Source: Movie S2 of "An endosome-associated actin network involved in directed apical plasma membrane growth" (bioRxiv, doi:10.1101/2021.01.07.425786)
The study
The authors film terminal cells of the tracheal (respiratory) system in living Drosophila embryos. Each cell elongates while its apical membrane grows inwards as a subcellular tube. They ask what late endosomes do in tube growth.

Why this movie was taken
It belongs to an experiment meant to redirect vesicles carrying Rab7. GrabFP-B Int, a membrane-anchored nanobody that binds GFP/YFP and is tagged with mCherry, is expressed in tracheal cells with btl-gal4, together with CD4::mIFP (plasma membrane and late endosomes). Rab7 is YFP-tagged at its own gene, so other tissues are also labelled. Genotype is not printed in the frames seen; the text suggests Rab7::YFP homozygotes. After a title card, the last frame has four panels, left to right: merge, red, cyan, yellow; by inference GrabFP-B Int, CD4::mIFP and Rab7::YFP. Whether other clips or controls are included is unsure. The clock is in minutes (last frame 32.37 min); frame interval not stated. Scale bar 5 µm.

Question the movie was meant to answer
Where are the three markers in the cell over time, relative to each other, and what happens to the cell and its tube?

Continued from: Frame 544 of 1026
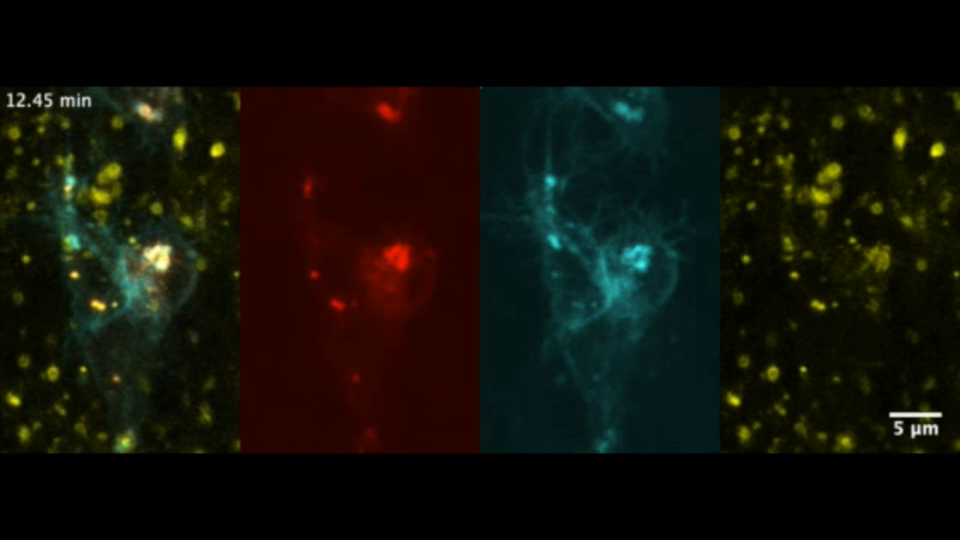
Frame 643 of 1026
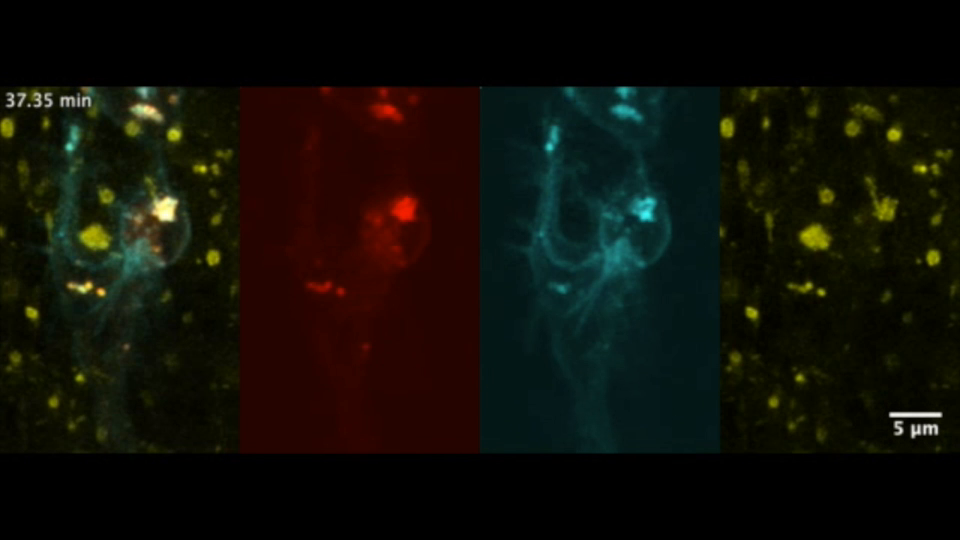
The terminal cell lengthens its process dorsally, and its probable tube now takes a U-shaped detour to reach it. The tip moves about 5 µm between 15 and 37 min; relative to the bright CD4 node the gain is nearer 3 µm, because the neighbouring cell and node also shift dorsally. The CD4::mIFP band runs almost straight from the node at 15 min, bows by 20 min and forms nested arcs by 27 min. At 37 min it dips, then turns sharply up the process with paired edges like lumen walls; the path from node to tip has grown from about 11 to 18 µm. Displacement probably started the bend, but the longer path suggests added membrane.

The tube follows its front, so tube and front are misdirected together. A neighbouring, probably non-tracheal cell may shape the bend: Rab7::YFP-rich bodies lacking anchor occupy the bay.

At 15–20 min the tip's CD4 compartment carries anchor and some Rab7::YFP, but by 37 min the tip spots have little of either. Another triple-positive punctum stays at the turn at 25–32 min, and anchor–Rab7 puncta remain in the crook. The front therefore advances without a stable anchored endosome pool. The neighbour's rosette stays compact.

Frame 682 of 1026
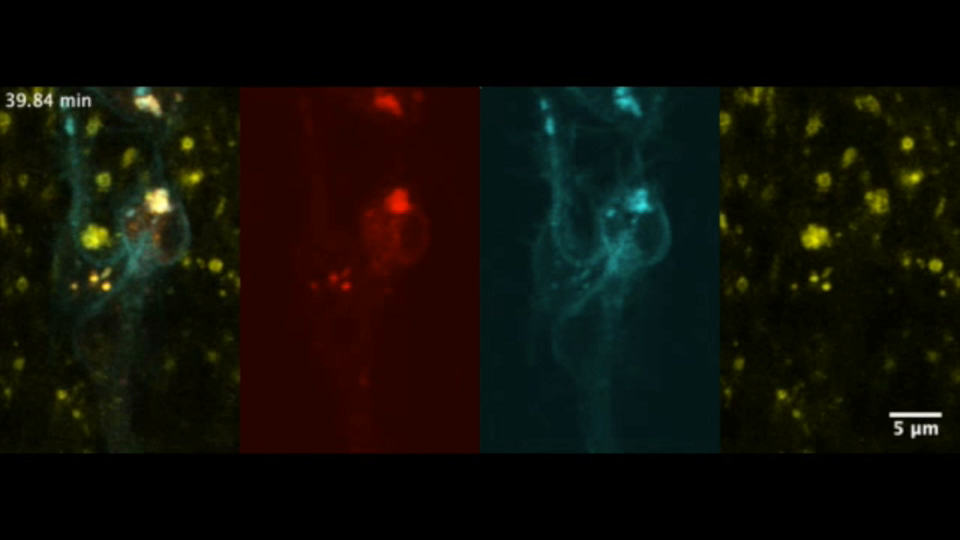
The terminal cell keeps its probable tube on the detour while its front still creeps dorsally. The CD4::mIFP band dips round the neighbouring Rab7::YFP-rich body and turns sharply into the process, much as at 37 min, so the bend is not a one-frame shift. The CD4 spots near the tip move about 2 to 3 µm farther out, only partly because the whole branch tip shifts, and still carry little anchor or Rab7::YFP. In this study's control cells CD4 spots also lead the tube tip, so the terminal cell retains such endosomes although its front heads the wrong way. An obstacle could still explain the bend itself.

In the crook, the chained anchor–Rab7 puncta separate into at least four spots with only weak CD4. They were probably distinct compartments held loosely together, so any nanobody tether there is reversible or allows motors to rearrange them. They lie on the outer side of the bend, yet proximity does not show that they pull the tube.

The neighbouring cell's rosette stays compact and triple-positive; small CD4-rich spots beside it carry less anchor. The clock then holds at 39.84 min.

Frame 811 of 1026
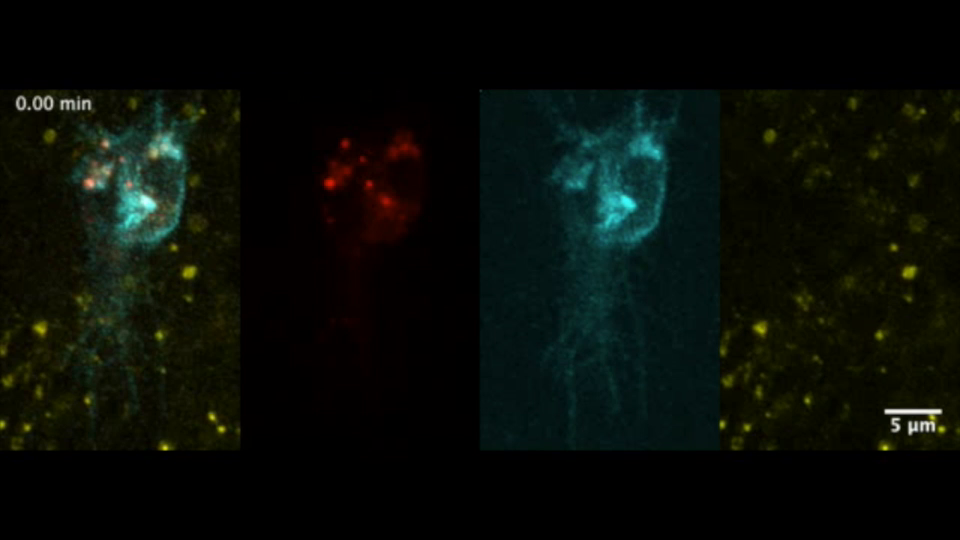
The authors' third card names this clip "No tube formed", so here the question is whether the terminal cell makes a tube at all. At 0 min CD4::mIFP fills a process that ends in filopodia reaching roughly 8–10 µm, yet shows no paired tube walls there. The cell is therefore protruding normally, toward the side that control terminal cells take. The brightest CD4 forms a compact wedge beside a dark oval. It probably lies where terminal, fusion and stalk cells meet, as the bright node did in the baseline, and could be a contact, a tube rudiment or clustered endosomes.

Two cells are probably visible: one holding the oval, with diffuse anchor, and a fainter one with flank puncta that leads into the process, the likely terminal cell. GrabFP-B Int sits in separate puncta, with no dominant rosette like the last clip's. Two groups overlap moderate CD4, and one punctum lies on the wedge. Rab7::YFP is weak at most of them although neighbouring tissue shows clear spots. Less Rab7::YFP, less capture or a different stage could explain this. The anchor does not clearly trace the basal outline.

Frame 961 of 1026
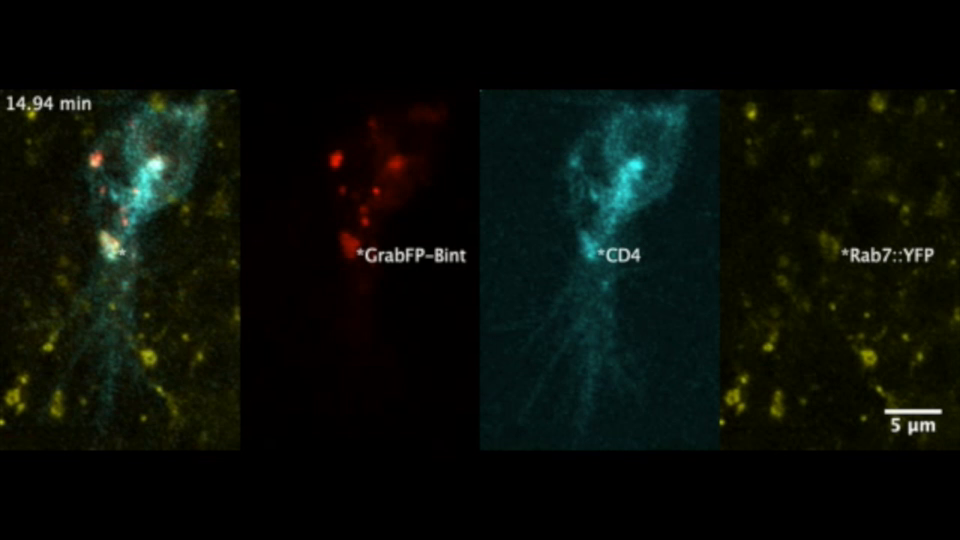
The terminal cell sends an anchor-bearing endosomal mass forward while no tube walls appear in its process. At 2.5–5 min the largest anchor spot sits on the bright CD4 node. Flank puncta on the terminal-cell side then gather into a CD4-rich mass, clear by 7.5 min and the largest by 10 min. This mass travels roughly 4 µm along the cell relative to the node, reaching the neck of the process by 15 min. It probably rides microtubules, with slow net movement suggesting pauses or a tug-of-war between motors. Three small anchor puncta seen inside the process at 2.5 min are gone by 5 min, so brief excursions also occur.

The mass carries GrabFP-B Int, CD4::mIFP and matching Rab7::YFP, and the authors mark it. Smaller anchor puncta still show little Rab7.

The CD4 wedge becomes a rod of about 5–6 µm, mostly by 7.5 min, pointing toward the process. It resembles the early arm of the baseline tube, but the authors score this cell as tubeless. Only one arm leaves the node, where control branches show two, so the rod may be the stalk or a contact seen edge-on. The clock then holds at 14.94 min.

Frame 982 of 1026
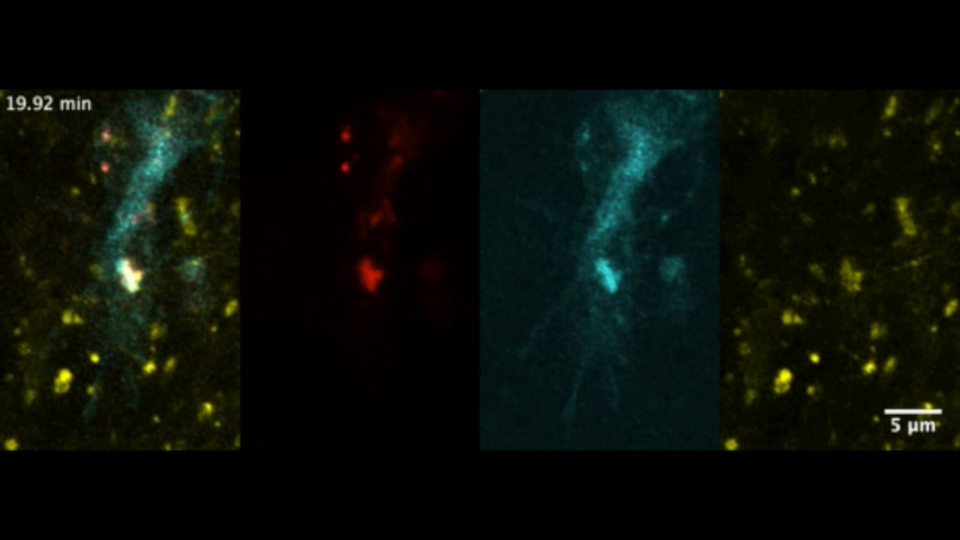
The terminal cell's main endosomal pool keeps moving outward, with the CD4 rod reaching close behind it. The triple-positive mass shifts roughly 3 µm in 5 min, past the neck into the base of the process. That is far slower than a motor's continuous run, so pauses, opposing motors or a load tethered to cytoskeleton are likely. CD4::mIFP and Rab7::YFP both become clearer there, consistent with more endosomes gathering, although focus has probably shifted, as the nuclear outline fades.

The CD4 rod lengthens from about 6–7 to 10 µm and straightens, losing its bright node. By shape alone this could be a growing tube. It could equally be the branch stalk or a contact tilting into the focal plane, which would agree with the authors' label; without a lumen or apical marker the movie cannot decide. No narrow paired walls continue past the mass into the process.

A flank compartment resolves into two puncta, while small anchor puncta beside the rod regroup, so not all compartments join the forward pool. Filopodia fluctuate without clear front advance.

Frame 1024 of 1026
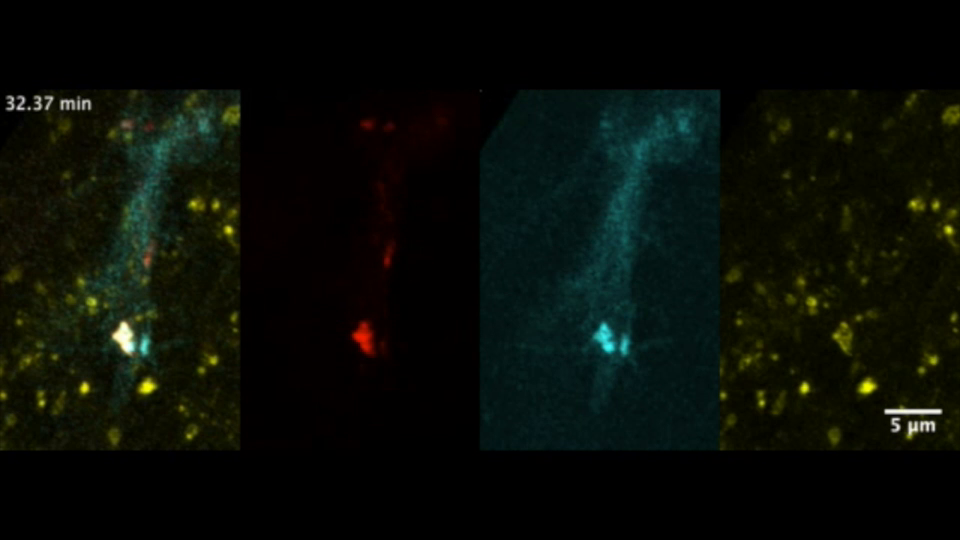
The terminal cell's endosomal mass and the CD4 rod part company. Between 22 and 27 min the CD4::mIFP rod extends to roughly 15 µm toward one flank, passing beside the triple-positive mass and the main filopodial fan. By 32 min it kinks near its base and broadens back toward the mass, ending diffusely. A structure that swings this much within minutes is more easily explained by the branch rolling or changing focus than by tube growth. The rod may be the stalk or a broad process, which fits the "No tube formed" label; a misguided tube cannot be excluded.

The mass still advances about 5 µm toward the tip between 20 and 32 min while the filopodial front hardly moves. Endosomes can therefore travel outward in a cell without a demonstrable tube. Rab7::YFP grows clearer there and by 30–32 min looks rim-like, while anchor fills the mass. A short CD4-rich, anchor-poor rod, perhaps an uncaptured endosome, shifts from behind the mass to beside it.

Anchor and Rab7::YFP remain in puncta, most prominently in this one mass, not along the basal outline. The clip thus fits aggregated endosomes better than surface capture; causation needs matched controls.

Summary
A tracheal terminal cell extends a filopodial front while building a membrane tube inside itself, using endosomes to sort membrane and carry cargo. In the first clip, apparently without Rab7::YFP, anchor sat mostly in internal puncta. Some gathered into a cluster by 10 min and a rosette by 28 min, probably in the neighbouring fusion cell. CD4::mIFP marked a probable tube growing toward the terminal cell's front from 14 to 20 min.

With Rab7::YFP, the second clip ("Misguided tube") showed all three markers in a rosette from 0 to 39.84 min, again in the neighbouring cell, and anchor–Rab7 puncta in the terminal cell. The terminal cell's process ran dorsally, probably opposite to its normal course. Its probable tube made a U-turn to follow, the path from node to tip growing from about 11 to 18 µm between 15 and 37 min.

The third clip is labelled "No tube formed". Flank puncta gathered into a triple-positive mass that reached the neck of the process by 15 min and neared the tip by 32 min. A CD4 rod lengthened to about 15 µm and swung aside; it may be stalk or cell contact.

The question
The movie answers partly. Anchor, CD4::mIFP and Rab7::YFP share large internal clusters (frames 412–682, 961–1024), while some anchor puncta lack CD4 and some CD4 spots lack anchor. In the second clip the tip's CD4 compartment carries anchor and some Rab7 at 15–20 min, but little by 37 min. Rab7::YFP never clearly lines the basal surface, though faint anchor rims the neighbouring cell, so redirection there is not shown. Anchor clusters also form in the baseline clip (frames 163–271), so clustering alone does not prove capture.

Both Rab7::YFP cells keep protruding. One makes a probable tube in the wrong direction; the other, by the authors' label, makes none, although CD4 alone cannot confirm that. Late endosomes may thus be needed for both forming and steering the tube. One cell per clip, without a tube-specific marker, cannot establish cause.

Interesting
1. The anchor is mostly internal even in the baseline, although it is basolateral in wing discs (PMC5388529). Tracheal cells may endocytose it heavily, or stable mCherry may accumulate in lysosomes. The location is clear, the cause uncertain. Surface labelling, Golgi and lysosome markers, and blocking endocytosis would separate these.

2. The endosomal mass in the third clip moves about 5 µm toward the tip between 20 and 32 min while the front barely moves and no tube is evident. Outward endosome transport may not need a tube, and an aggregated pool near the tip may not suffice to build one. I am fairly confident of the movement, not of the link. Imaging microtubules and an apical marker, then releasing the aggregate, would test it.

3. At 30–32 min Rab7::YFP looks rim-like around that mass, while anchor fills it. Rab7 may lie on limiting membranes, with some anchor or its mCherry inside, out of reach. Confidence is low: two weak-signal timepoints. Super-resolution or correlative electron microscopy could resolve it.

